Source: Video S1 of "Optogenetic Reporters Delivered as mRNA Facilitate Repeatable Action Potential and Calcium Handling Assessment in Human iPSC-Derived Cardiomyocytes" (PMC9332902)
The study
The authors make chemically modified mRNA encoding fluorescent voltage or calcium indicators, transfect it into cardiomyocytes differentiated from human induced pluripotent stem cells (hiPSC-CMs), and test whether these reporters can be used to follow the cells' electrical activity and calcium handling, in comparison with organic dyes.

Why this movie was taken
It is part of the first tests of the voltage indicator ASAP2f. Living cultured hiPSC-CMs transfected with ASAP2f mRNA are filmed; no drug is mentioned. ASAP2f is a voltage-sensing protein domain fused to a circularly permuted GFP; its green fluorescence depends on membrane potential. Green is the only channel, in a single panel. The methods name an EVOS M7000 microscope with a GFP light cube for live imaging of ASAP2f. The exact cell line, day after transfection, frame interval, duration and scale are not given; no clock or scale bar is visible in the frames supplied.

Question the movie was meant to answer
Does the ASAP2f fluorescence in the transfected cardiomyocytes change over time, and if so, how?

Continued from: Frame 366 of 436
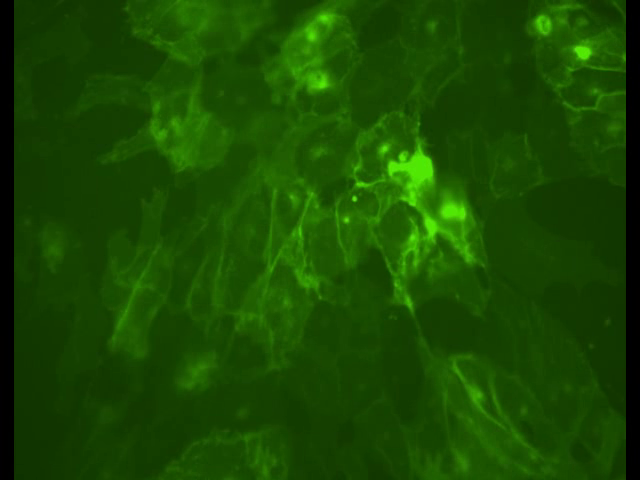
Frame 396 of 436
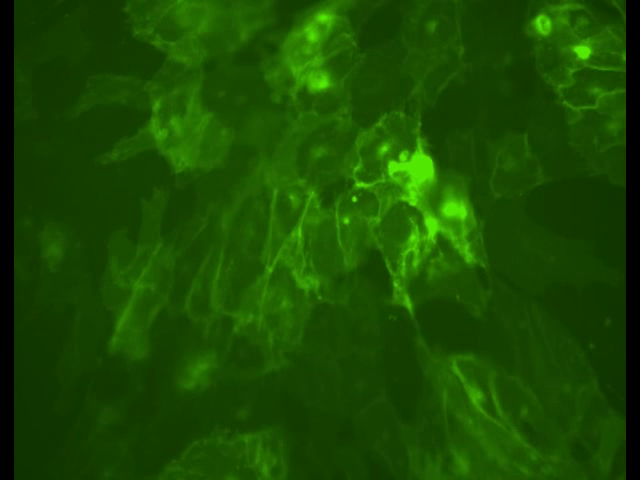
The cardiomyocytes hold the plateau of their fifth action potential, contract, and begin to repolarize. ASAP2f fluorescence sinks about 2% further, stays low across the central sheet and the membrane around the saturated cell, then rises gradually from about frame 380, with no abrupt step. Roughly half of the loss is regained about 28 frames after onset, as in earlier beats, so the cells repeat the shape of the voltage cycle as well as its spacing. That fits calcium channels and delayed-rectifier potassium channels resetting to a similar state before each beat, although ASAP2f reports only their combined effect on voltage.

The fifth contraction matches the others. The central lines and the saturated cell shift in opposite senses, are near full displacement within about ten frames, and remain mostly displaced at the end, while the fluorescence is already well into recovery. The same lag between voltage and movement has now appeared on every beat. The return is incomplete and should level off; at roughly 83 frames per cycle, a sixth depolarization would fall after the movie ends.

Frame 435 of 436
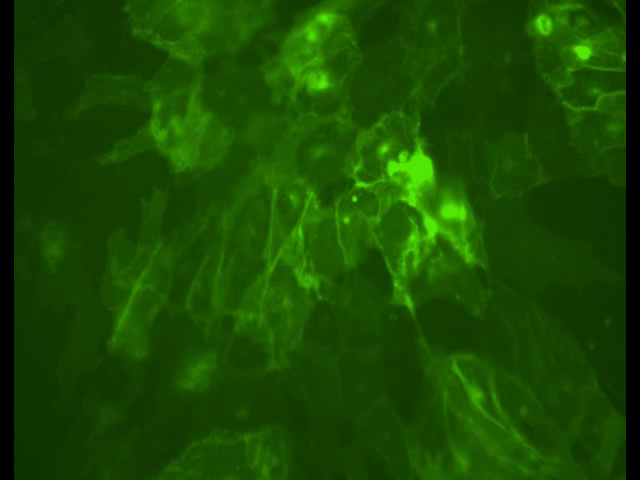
The cardiomyocytes complete their fifth repolarization, relax, and are resting between beats as the movie ends. ASAP2f fluorescence in the central sheet and around the saturated cell rises about 2% until near frame 410, then slides slowly. The membrane lines return to rest by about frame 415. No sixth drop appears, as expected: only about 69 frames have passed since the fifth onset, short of the roughly 83-frame cycle.

Over the whole movie, the cells' reporter signal changes rhythmically: five abrupt losses of about 6 to 7% in the central sheet, each held low and then slowly recovered, with no loss of size. Each is followed within a few frames by a contraction, and relaxation trails the recovery. This is best explained by spontaneous action potentials coupled to shortening and probably shared through gap junctions. Beneath the rhythm the labelled cells fade by about 13% and nearly unlabelled areas by somewhat more, mainly from bleaching.

The movie does not identify the ionic currents, a leading cell or the beat rate in seconds. Nearly unlabelled areas lack matching dips, so periodic illumination is ruled out, but a voltage-insensitive fluorescent protein or blocked contraction would be needed to exclude a small part from cells moving in and out of focus.

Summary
The cardiomyocytes translate the delivered mRNA and place ASAP2f in borders, sheets and processes, while some reporter probably stays in internal compartments. Depolarization dims ASAP2f and repolarization restores it, so each action potential should appear as a dip. The labelled cells dimmed abruptly and almost together five times, at about frames 32–33, 116–118, 198–200, 280–283 and 364–366, by about 6 to 7% at the lowest point in the central sheet and 4 to 7% in most other well-labelled cells. Each time the signal stayed low, was half recovered about 26–30 frames after onset, and peaked some 45–50 frames after onset in the central sheet. The roughly 83-frame cycle fits spontaneous firing: inward current drives the upstroke, calcium current probably sustains the plateau, potassium current repolarizes the membrane, and pacemaker current brings it back to threshold. Gap junctions probably synchronize neighbours. Every dip was followed within a few frames by a small contraction, in which neighbouring cells shifted in different directions, and relaxation trailed the recovery of fluorescence. Beneath this rhythm the labelled cells faded steadily by about 13%, and nearly unlabelled areas by 17 to 20%, mainly from bleaching and perhaps some lamp drift.

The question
Yes: ASAP2f fluorescence changes rhythmically, with small, abrupt losses followed by slower recovery, on top of a slow fade. The movie answers this clearly for the existence and pattern of the change, and well for its cause. The direction and asymmetry fit action potentials, and in other work ASAP2f traces human stem cell-derived cardiomyocyte action potentials (PMC8164304). Nearly unlabelled areas do not show matching dips, so periodic illumination is ruled out. Movement is present on every beat, but the fluorescence falls before the cells move, recovers before they relax, and drops by nearly the same amount after the in-plane movement is corrected, so voltage is the better explanation. The dips are smaller than the 17% and 29% reported for ASAP1 and ASAP2s in hiPSC-CMs (PMC5584994), probably because background and internal reporter dilute them. There is no voltage-insensitive control, so a small contribution from cells changing focus remains possible, and without a frame interval the beats per second and true action-potential duration remain unknown.

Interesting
1. Cells with very different reporter levels dim within the same few frames. This could mean electrical coupling, with expression not obviously disturbing rhythm. I am confident of the synchrony, less of its cause: the frame rate, and repeated frames in the file, hide any delay or leading cell. Test with faster imaging, per-cell traces and a gap-junction blocker.

2. Each depolarization is followed by a contraction of the same size, starting about one to three frames after the main drop, and mechanical relaxation lags repolarization by several frames. This could report excitation-contraction coupling with calcium clearance setting the lag. Confidence is high that the cells move after every dip, low on which cells shorten and which are pulled. Test with simultaneous calcium imaging and a myosin inhibitor such as blebbistatin, which should abolish the movement and leave the dips.

3. Some cells away from the central sheet regain their fluorescence sooner than it does, and briefly overshoot their later resting level. This could reflect shorter action potentials or a brief hyperpolarization, or thickness and focus changes during relaxation. Confidence is moderate for the early recovery, which survives correction for in-plane movement, and low for its cause. Test with contraction blocked, or by patch clamp of the same cells.

